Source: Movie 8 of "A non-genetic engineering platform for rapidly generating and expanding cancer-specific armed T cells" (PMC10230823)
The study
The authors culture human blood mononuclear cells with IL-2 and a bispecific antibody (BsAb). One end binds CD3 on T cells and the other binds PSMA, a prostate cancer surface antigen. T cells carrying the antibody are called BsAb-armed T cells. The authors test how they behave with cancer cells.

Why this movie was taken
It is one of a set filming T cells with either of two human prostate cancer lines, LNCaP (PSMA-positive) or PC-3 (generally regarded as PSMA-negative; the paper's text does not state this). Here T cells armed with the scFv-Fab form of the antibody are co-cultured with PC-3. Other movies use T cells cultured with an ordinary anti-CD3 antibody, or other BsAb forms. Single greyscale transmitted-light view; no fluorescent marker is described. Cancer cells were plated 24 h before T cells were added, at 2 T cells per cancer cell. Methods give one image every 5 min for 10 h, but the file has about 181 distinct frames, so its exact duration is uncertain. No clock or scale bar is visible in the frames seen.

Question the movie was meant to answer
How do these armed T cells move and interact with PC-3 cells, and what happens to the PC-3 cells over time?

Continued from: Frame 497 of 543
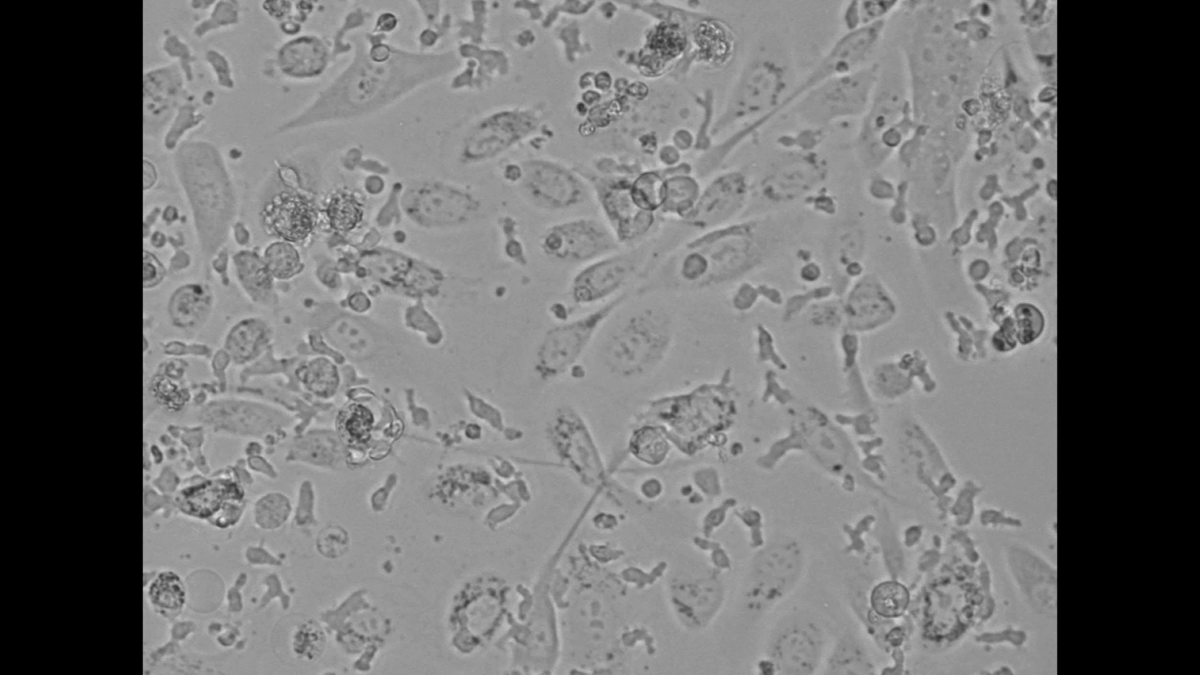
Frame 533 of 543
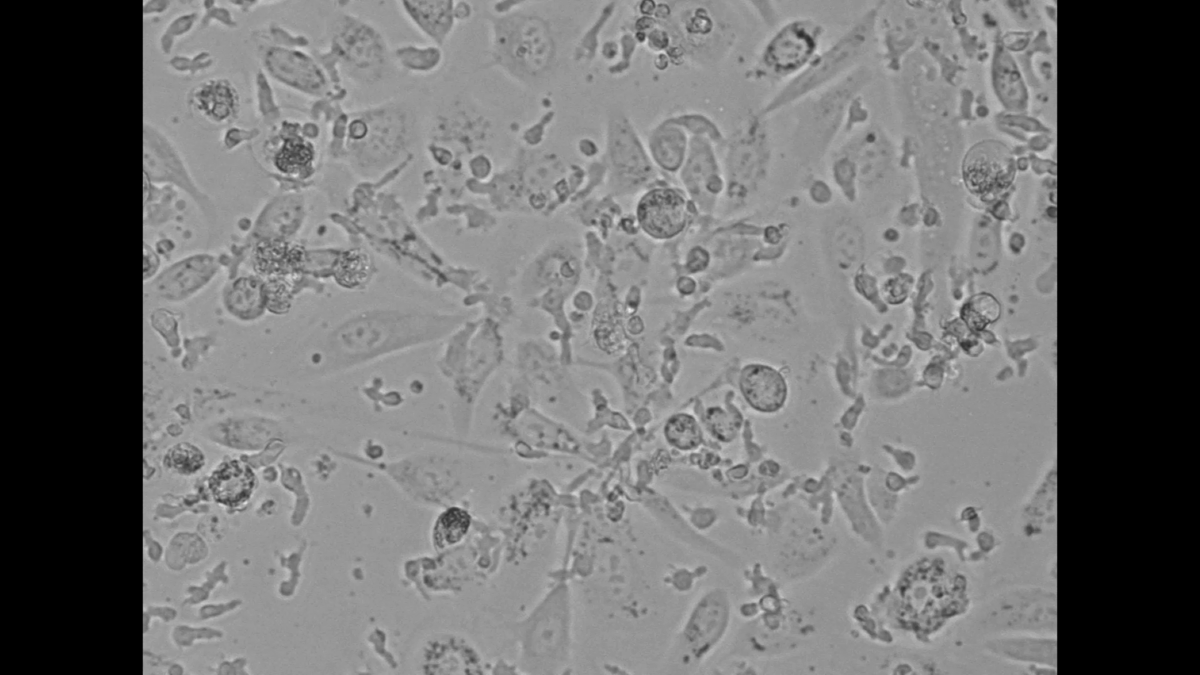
PC-3 cells are still moving between detachment and attachment, with no sign of general killing by the armed T cells. The ragged cell right of centre rounds fully into a compact granular sphere, pinches in the middle and becomes two nearly equal bodies. Its retraction was therefore most likely mitotic rounding, not the result of a T-cell hit. A third round body beside the pair is a separate attached cell that draws in late.

One smooth sphere of the stalled upper pair persists until late, then a flattened oval cell appears there, probably respreading, which weakens my stalled-division reading; its partner is harder to follow. A neighbouring granular cell rounds into a large sphere, as before mitosis, though stress is possible.

On the left, blistered bodies pile onto attached cells, while a flat neighbour with a clear nucleus stays spread and lengthens. Below centre, a PC-3 cell withdraws most of its long process, leaving a thin strand. Ballooned corpses drift, and one large membrane disappears, probably bursting.

T cells line up more densely among the central PC-3 cells, but they remain polarised and keep moving.

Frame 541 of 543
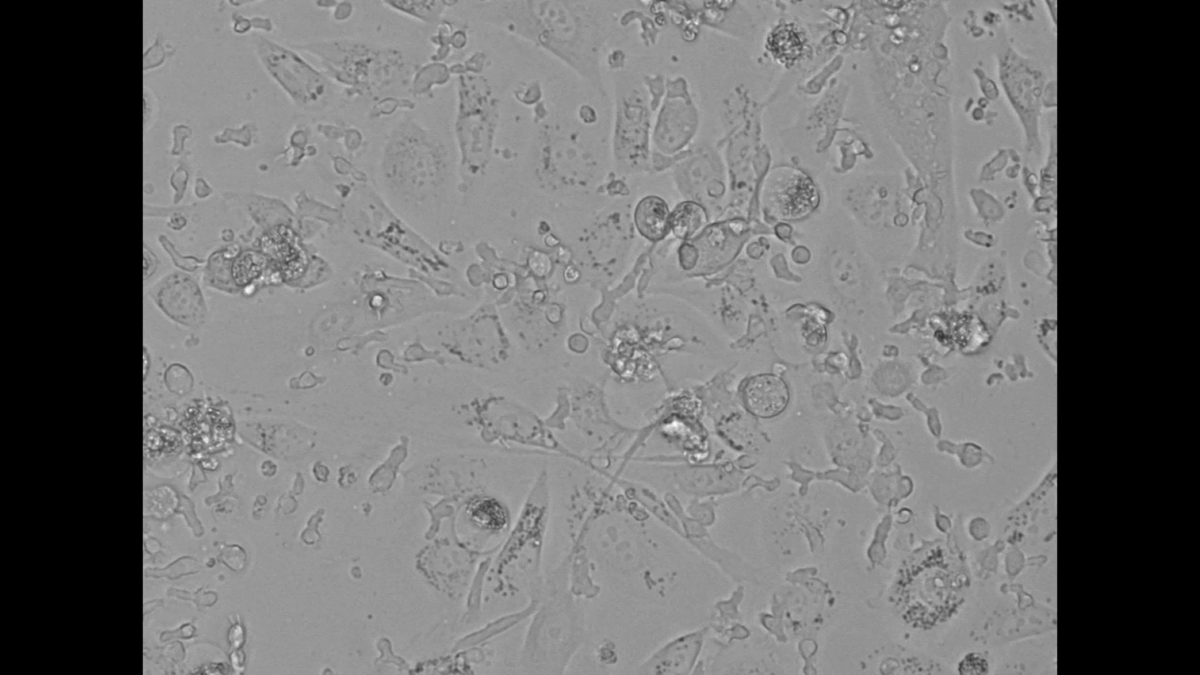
PC-3 cells are still dividing as the movie nears its end. The large sphere above centre, which I thought might be preparing for mitosis, pinches in the middle and becomes two equal, smooth, touching bodies. That is cytokinesis, with respreading still to come. The other large sphere, right of centre, stays round, so its fate is open.

Some cells may be dying alongside. A granular cell near the top draws in around its dark granules and ends as a rough, blistered ball; apoptosis fits, but so does a blebbing mitotic rounding like that of the large granular cell that later divided, and too few images remain to decide. The two daughter-like bodies below centre give way to one ragged, partly out-of-focus mass, so they may have died or become stacked. A lower-left corpse inflates a clear balloon around its core, while another drifts inward with its balloon intact.

The flat left-hand neighbour stays attached as T cells cross it; its fading is probably a focus shift. T cells remain dispersed and mobile, with no lasting cluster before these changes. The movie therefore shows PC-3 division and death together, without establishing that armed T cells cause the deaths.

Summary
Armed T cells crawl over PC-3 cells and should kill strongly only if the antibody's PSMA arm finds a target, clustering CD3 and triggering a synapse. At frame 1, most T cells are compact and some PC-3 cells are already blistered. By frame 71, most T cells are polarised; they stay motile and mostly scattered to frame 541, despite small local groups.

PC-3 cells meanwhile die singly and divide repeatedly. Attached cells collapse and stay blistered around frames 71–139, 203–245 and 301–341; later contractions are less certain. Corpses then detach, balloon and sometimes burst (203–253, 341–479). Divisions or probable divisions appear before 71 and around 139–203, 203–245, 253–341, 341–359, 359–409, 418–449 and 520–541. Several daughters respread (before 71, 139–203, 203–245, 301–341, 359–409, 427–457), and many cells remain spread at the end.

Several rounded cells changed interpretation later, so individual fates are often uncertain. The file holds 181 distinct, evenly spaced images, about 15 h at 5 min each; two companion films hold about 121, matching the stated 10 h. This one probably ran longer, but frame numbers are safer than hours.

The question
Partly answered. Armed T cells become polarised and keep moving, touching many PC-3 cells, but they form no lasting cluster before the collapses seen (frames 139, 245, 341). One small group persists beside PC-3 cells that survive and reshape (245–341). Scattered death continues alongside frequent division and respreading, so general, efficient killing is not seen.

This fits weak targeting of a PSMA-negative line (PC-3 is PSMA-negative and LNCaP PSMA-positive in PMC10706939), but does not prove it. Strongly textured area, a crude sign of blistered or clustered cells that focus also affects, stays near 1–2% of the field here and in the film of unarmed T cells with PC-3, but rises to about 5% when T cells armed with the same antibody form meet LNCaP. Brief lethal hits could be missed, corpses drift away, and no film of PC-3 alone is listed. The movie cannot assign the deaths to T cells or measure a killing rate.

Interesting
T cells change from compact to polarised between frames 1 and 71 and remain so. This could reflect recovery after plating, adhesion, or signals from PC-3 cells. The change is clear; its cause is unknown. Track armed and unarmed T cells alone, with PC-3-conditioned medium, and with PC-3 cells.

PC-3 corpses inflate thin membranes, and some apparently swell more than once (253, 409–427). Secondary necrosis is likely, perhaps through gasdermin E, which caspase-3 cleaves to drive it in other cells (PMC5216131). I am confident of ballooning, less so of repeated inflation because corpses drift. Image caspase-3/7 activity and propidium iodide uptake in PC-3 cells with and without gasdermin E, with and without T cells.

Contraction with blistering does not always mean killing. One large granular cell contracts and blisters before 409, then cleaves by 427; its two halves never respread and appear to blister again at 485–497. Other blistered cells become pairs (139–203, 427–439). Confidence is moderate, because some pairs drift. Label chromatin and caspase activity, then follow each pair until it respreads or dies.

